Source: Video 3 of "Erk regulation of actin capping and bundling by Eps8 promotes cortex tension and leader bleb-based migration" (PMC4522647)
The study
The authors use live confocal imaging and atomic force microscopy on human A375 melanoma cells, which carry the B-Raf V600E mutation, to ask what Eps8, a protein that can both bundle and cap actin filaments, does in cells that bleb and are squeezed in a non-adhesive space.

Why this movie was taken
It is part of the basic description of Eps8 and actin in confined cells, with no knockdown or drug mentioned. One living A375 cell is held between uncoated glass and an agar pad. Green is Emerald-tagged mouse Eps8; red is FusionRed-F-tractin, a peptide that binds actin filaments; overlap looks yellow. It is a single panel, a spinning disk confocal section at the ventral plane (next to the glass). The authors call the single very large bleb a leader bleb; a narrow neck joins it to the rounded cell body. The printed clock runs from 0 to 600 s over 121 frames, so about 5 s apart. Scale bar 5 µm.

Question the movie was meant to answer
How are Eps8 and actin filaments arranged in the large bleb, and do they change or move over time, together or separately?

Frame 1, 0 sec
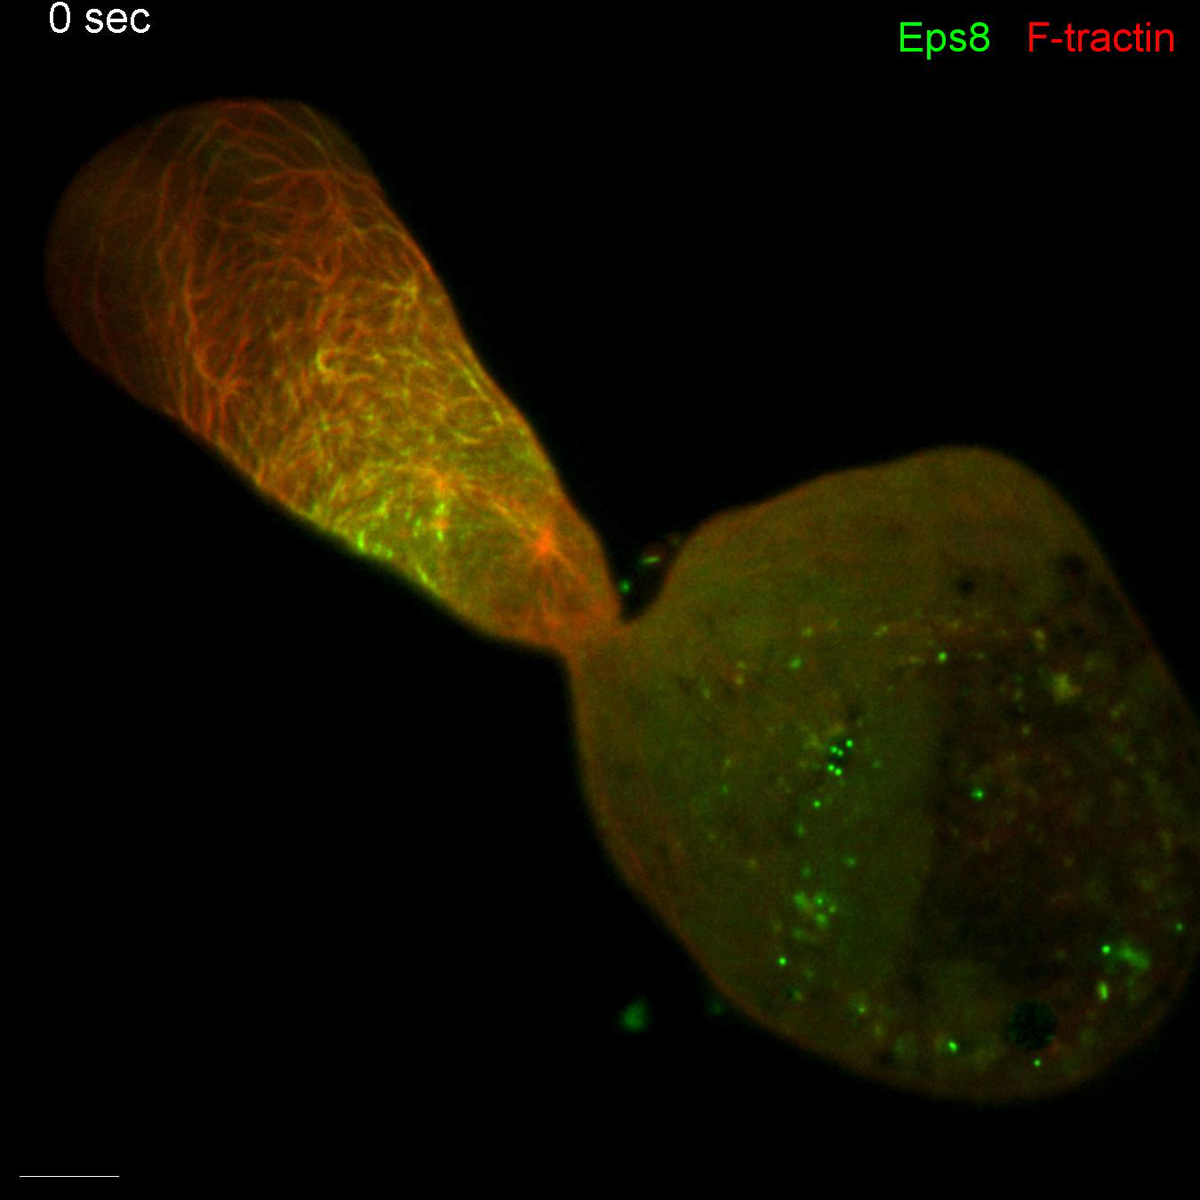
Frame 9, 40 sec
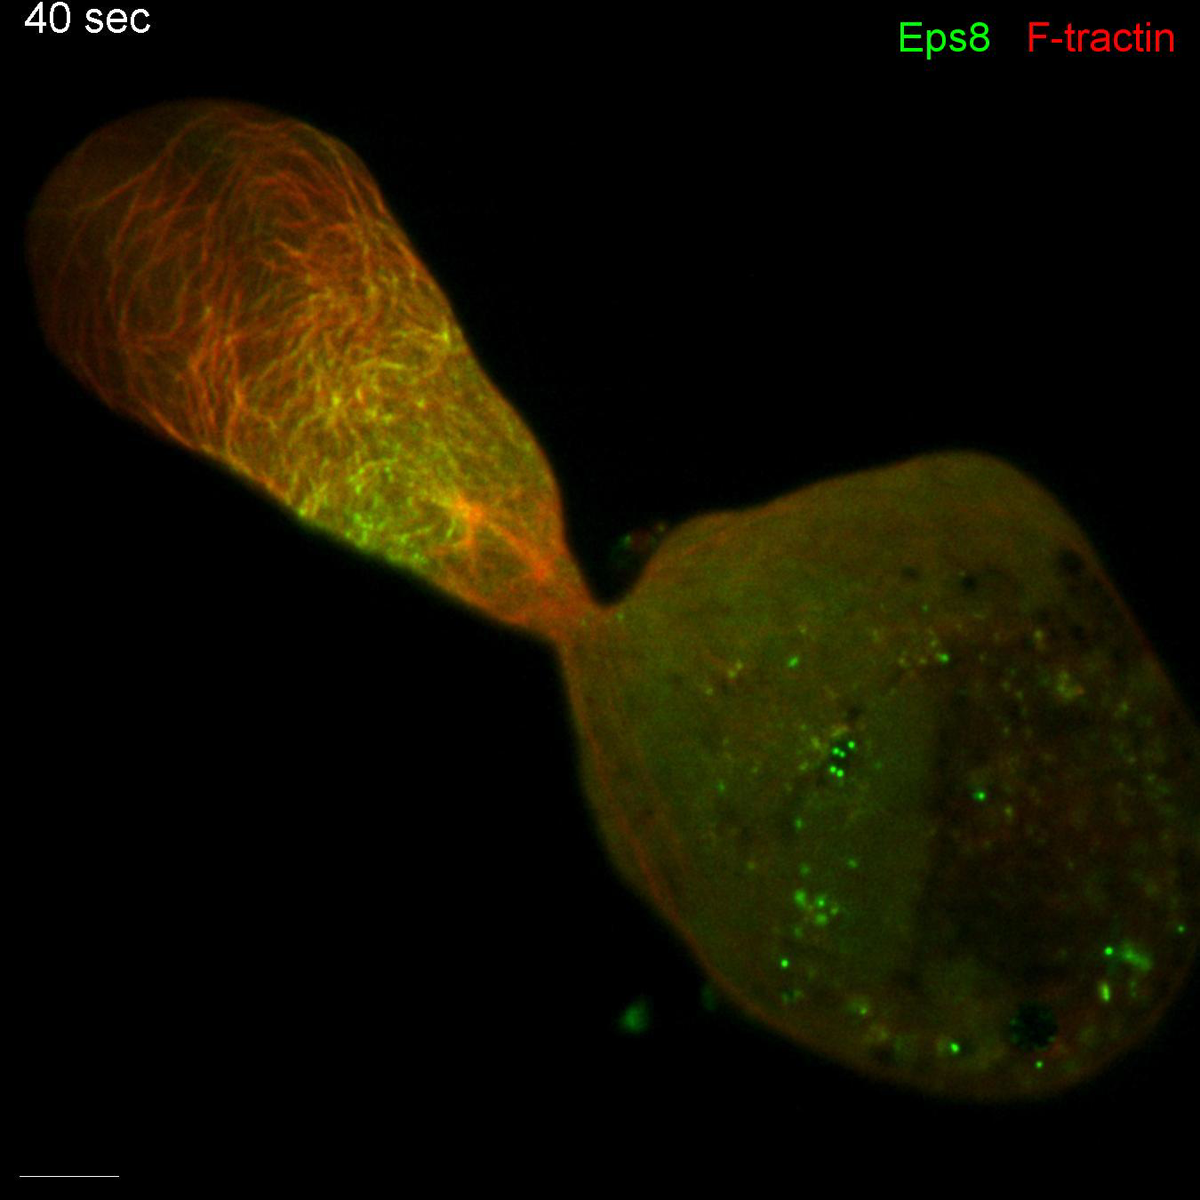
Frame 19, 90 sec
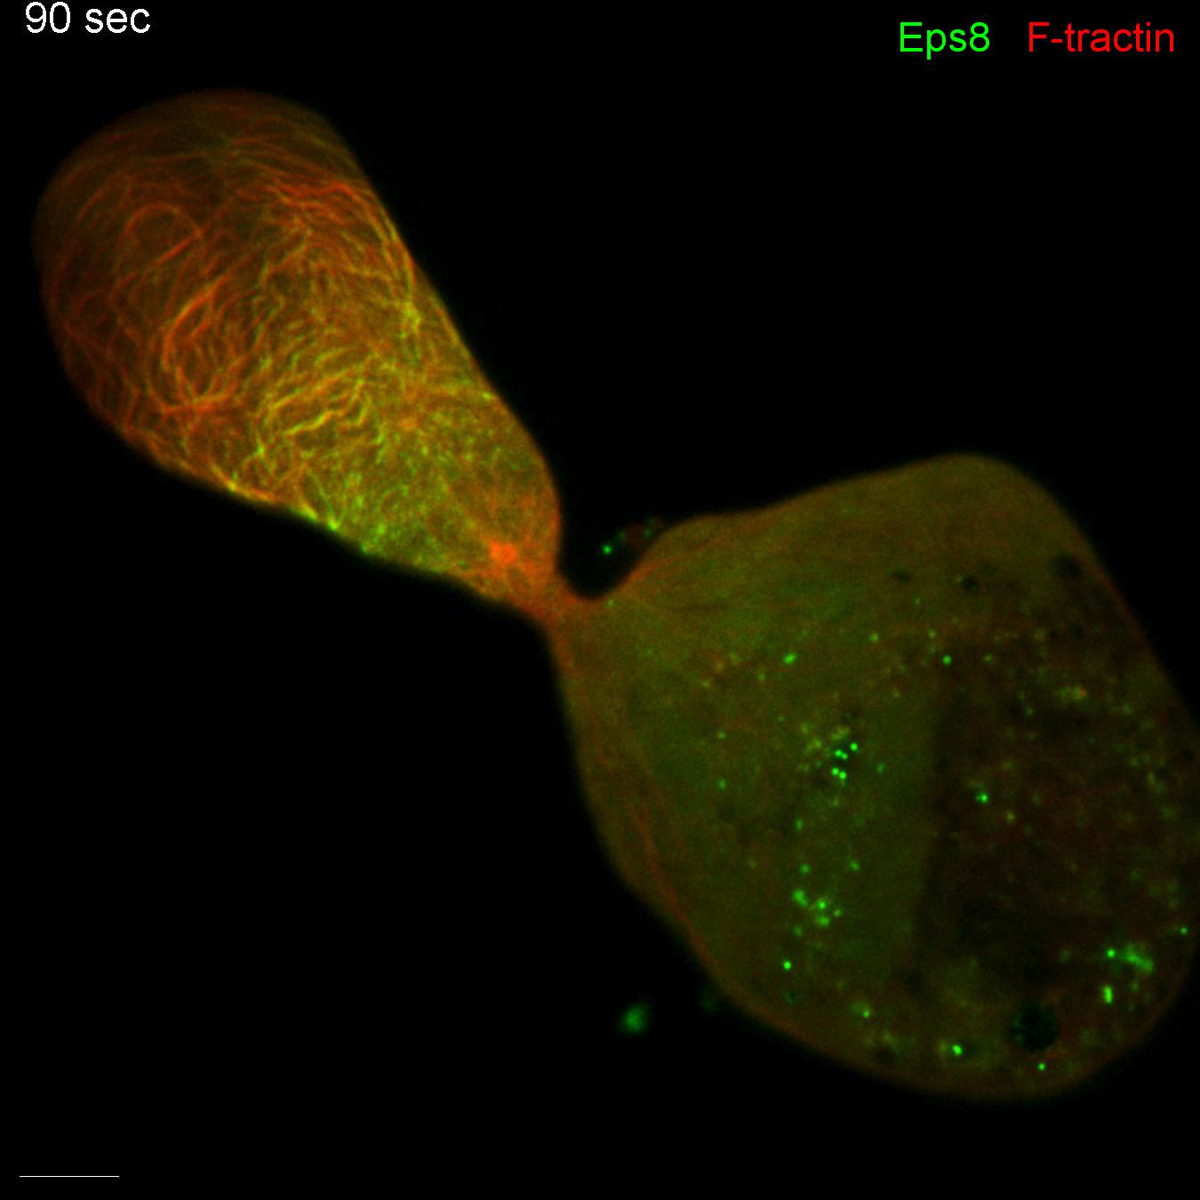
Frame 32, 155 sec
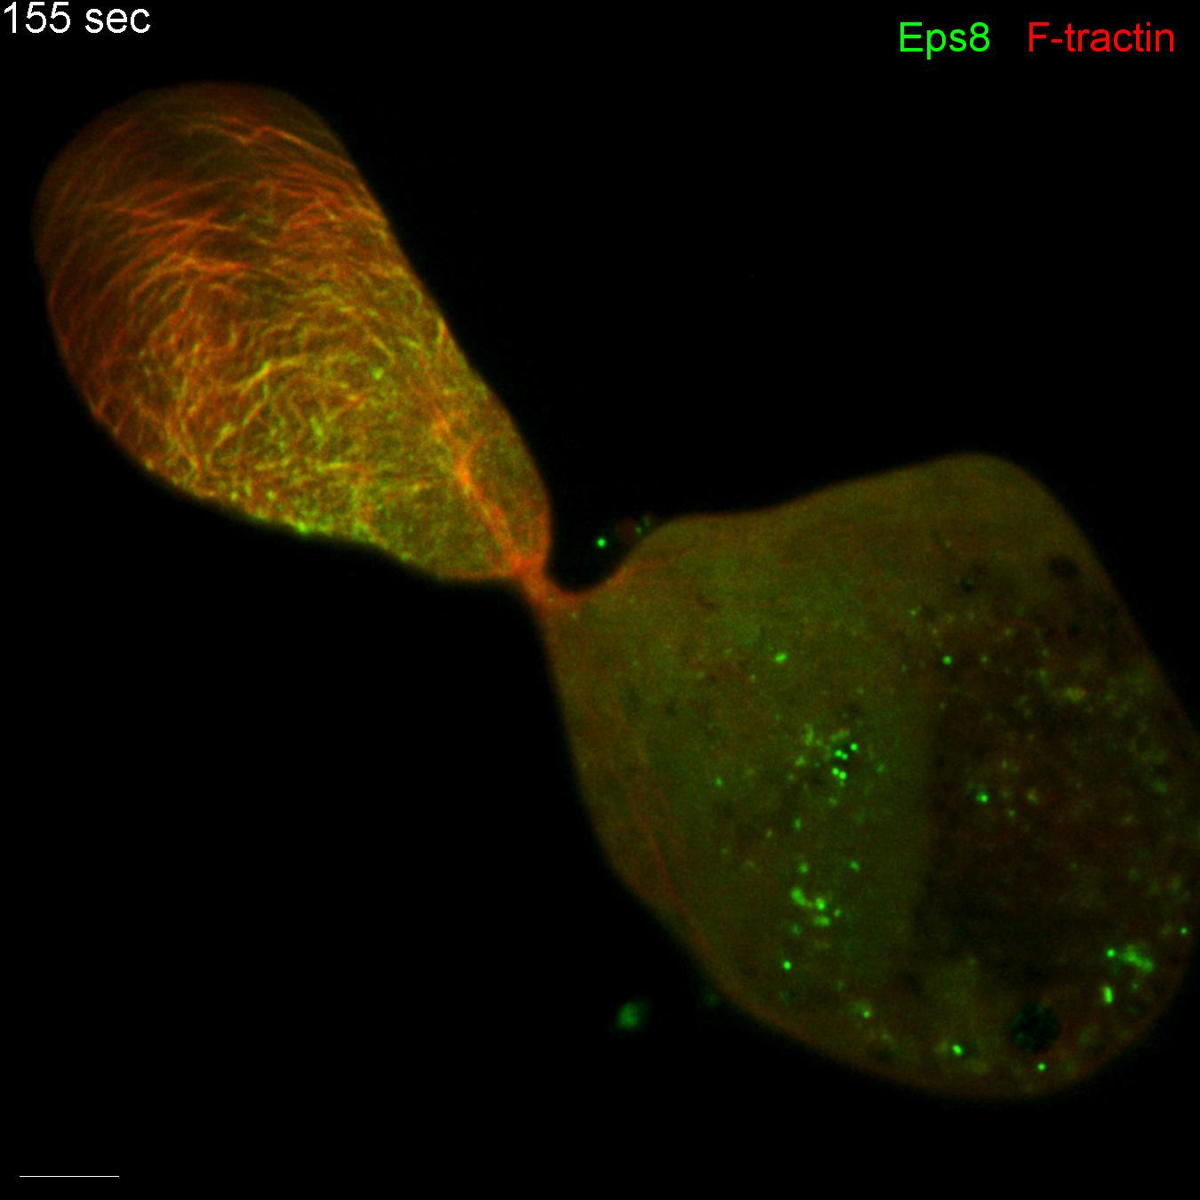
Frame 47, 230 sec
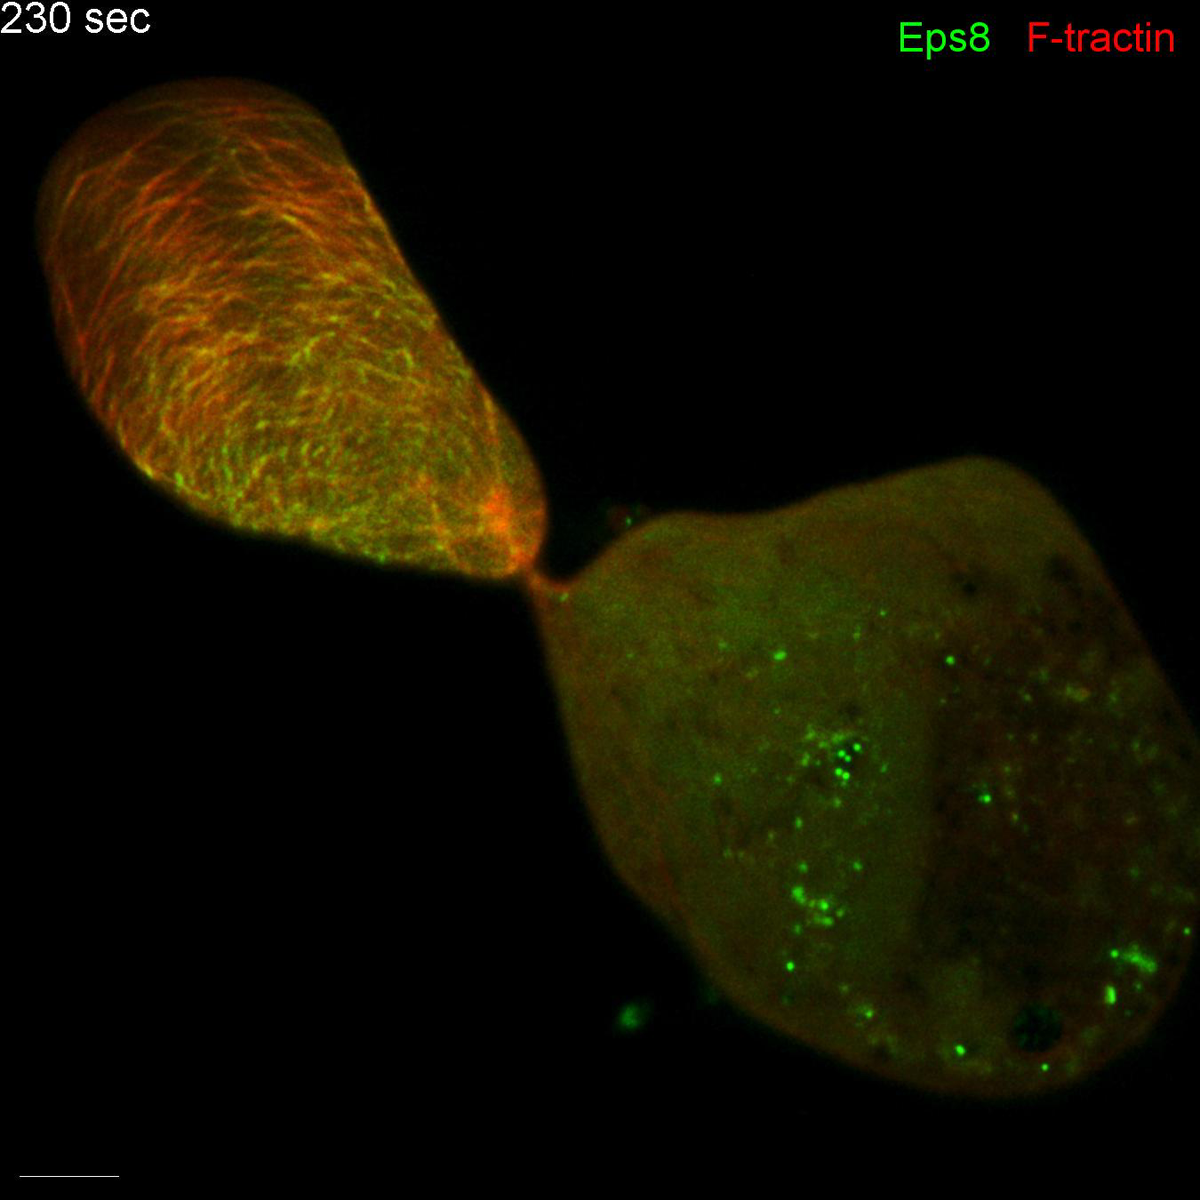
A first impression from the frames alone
Neck tightening comes before the fourfold slowdown of cortical flow. Seen: the neck narrows from about 5 µm to about 2.3 µm by 155 s, while mid-bleb flow is still about 4.5 µm/min. The flow then falls to about 3.7 (230 s), 2.5 (305 s), 2 (380 s) and 1 µm/min (600 s). Known: a steady cortical conveyor needs filaments disassembled at the base and subunits returned toward the tip. Inference: the closing neck may make the bleb a semi-isolated compartment, limiting exchange of monomer, ATP, myosin or pressure with the body, so the conveyor runs down. Alternatives are weaker myosin pulling, slower filament removal, or light damage. The order of events is the new point, but it rests on one cell.

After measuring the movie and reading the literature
Bleb neck narrows before actin flow slows
In one squeezed melanoma cell (1 of 1 that could be measured), the neck of its giant bleb had made half of its narrowing about three minutes before the sliding actin layer had made half of its slowdown; the cause is untested, and the fading of the bleb's actin and Eps8 gradient fits the timing at least as well as the closing neck.

No test of cause was possible: the neck was not altered, myosin was not labelled, and no other movie (0 of 5 opened) lets neck and flow be measured together. What follows is one cell.

A melanoma cell squeezed under agar pushes out a giant bleb whose actin cortex slides from tip to neck. The first reader claimed that the neck tightened before that flow slowed, and suggested that the closing neck starves the bleb.

The order is real in this cell. The neck narrows from 4.6 µm to 2.3 µm by 150 s and then creeps to about 1.5 µm. Flow holds near 4.4 µm/min from 60 to 190 s and falls to 1.26 µm/min at the end, about 3.5-fold. Half of the neck's loss is reached at 75-110 s and half of the flow loss at 270-280 s. Eps8 and F-tractin give the same speeds. The cell body is nearly still, and a known artificial shift is recovered.

A third quantity changes in between: the difference between base and tip. F-tractin at the base starts at 2.2 times the tip level and Eps8 at 4 times; both ratios end just below 1, with half-times of 195 and 220 s. In zebrafish stable blebs, such gradients and flow sustain each other. I therefore prefer loss of cortical polarity, at about 45%. Against it, slower flow would also flatten the gradient, and the red ratio stops changing while flow still falls.

The isolation idea gets mixed support. The authors show that a neck slows exchange of a soluble protein, and my rough reading of Video 9 does not contradict this, but that neck is about 4.5 µm wide, like this one at its start. Here the filament pattern does not last longer as flow slows, and Eps8 in the bleb keeps rising. Lack of myosin or monomer remains untested.

Slow disassembly is known to halve flow after cofilin-1 inactivation, but actin then piles up in lengthening necks, unlike here. Light damage is not excluded: red in the body drops 18%, though the whole-cell sum drops only 5%.

The paper plots the slowing without comment: the kymograph streaks in Figure 1M bend. I found no neck width or speed over time in the passages read; Figure 1-figure supplement 1 was not opened. Six searches found no report of this order. The finding is a modest new case of known neck and flow biology.

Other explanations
1. Closing neck isolates the bleb and the conveyor runs down (reader's idea), about 15%. Decisive tests (severing or widening the neck; exchange in the same cell) cannot be run here.
FOR: the order is right; the authors report that the neck slows mEos2 exchange. In my decoding of Video 9 (1 cell) the bleb/body excess ratio shows no clear trend to equal over about 9 s; the exchange rate is about 0 or 0.005 per s depending on how the pseudocolour is inverted, and most of the signal loss is fading in both parts.
AGAINST: that neck measures about 4.5 µm, as wide as this one at its start, so slow exchange did not need closure. The filament pattern does not persist longer as flow slows: green 40 s correlation is 0.32 at the start and 0.33 at the end, red 0.48 then 0.26; red contrast also fell, so this is a weak test of turnover. Eps8 summed over the bleb rises 9% while the body loses 4%; F-tractin +4% and -18%, not what sealing predicts, though this is one plane and focus could contribute. ATP and pressure should pass a 1.5-2 µm opening within seconds (inference). Monomer or myosin supply remains possible.

2. Slower disassembly at the neck, about 15%. FOR: inactivating cofilin-1 by light cuts flow by about half within minutes. AGAINST: there actin accumulates and necks elongate; here base F-tractin falls from 114 to 85 and the neck stays short.

3. Light damage, about 15%. FOR: flow falls under constant imaging, and red in the body drops 18%, which may be bleaching. AGAINST: red summed over the cell drops only 5%, green does not drop, and flow does not decline for the first 190 s. A threshold effect cannot be excluded.

4. Measurement artefact (drift, lost contrast, projection), about 5%: made unlikely by the body and injection controls and by agreement of both channels and lags.

Something else: about 5%.

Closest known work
Nearest: PMC8253594 (opened). In A375 leader blebs, inactivating cofilin-1 with light cuts cortical flow by about 50% within minutes, with actin and myosin piling up in elongating necks. Same: the state of the neck and flow speed change together. Differs: induced, and the neck elongates. What is left as new here: an unprovoked slowdown, 3.5-fold, that follows neck narrowing by about three minutes, in one cell.

PMC4522647 (source, opened in passages): same cell; flow to the neck and a neck diffusion barrier. Differs: no time course of neck or speed in the passages read.

PMC4328143 (opened in passages): zebrafish stable blebs; contractility gradients and flow reinforce each other, and flow falls with lower intracellular pressure. Same principle as my preferred reading; differs in cell type, and no neck timing in the passages read.

PMC13364714 (opened in passages): A375M2 leader blebs, flow mapped by image correlation; jasplakinolide strongly hinders flow. Differs: average flow profiles; no neck closure or run-down in the passages read.

Six searches, which match titles and abstracts only, found no report that neck narrowing comes before flow decay.

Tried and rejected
My first neck algorithm returned 0.04 µm everywhere because it paired adjacent outline points; it was replaced and cross-checked. The first correlation script returned no output. The Video 2 neck sizes in a check used a wrong scale bar and are replaced by a check. The exchange rate from Video 9 depends on how the pseudocolour is inverted and is only a rough bound. Drift and saturation were tested and do not explain the result.

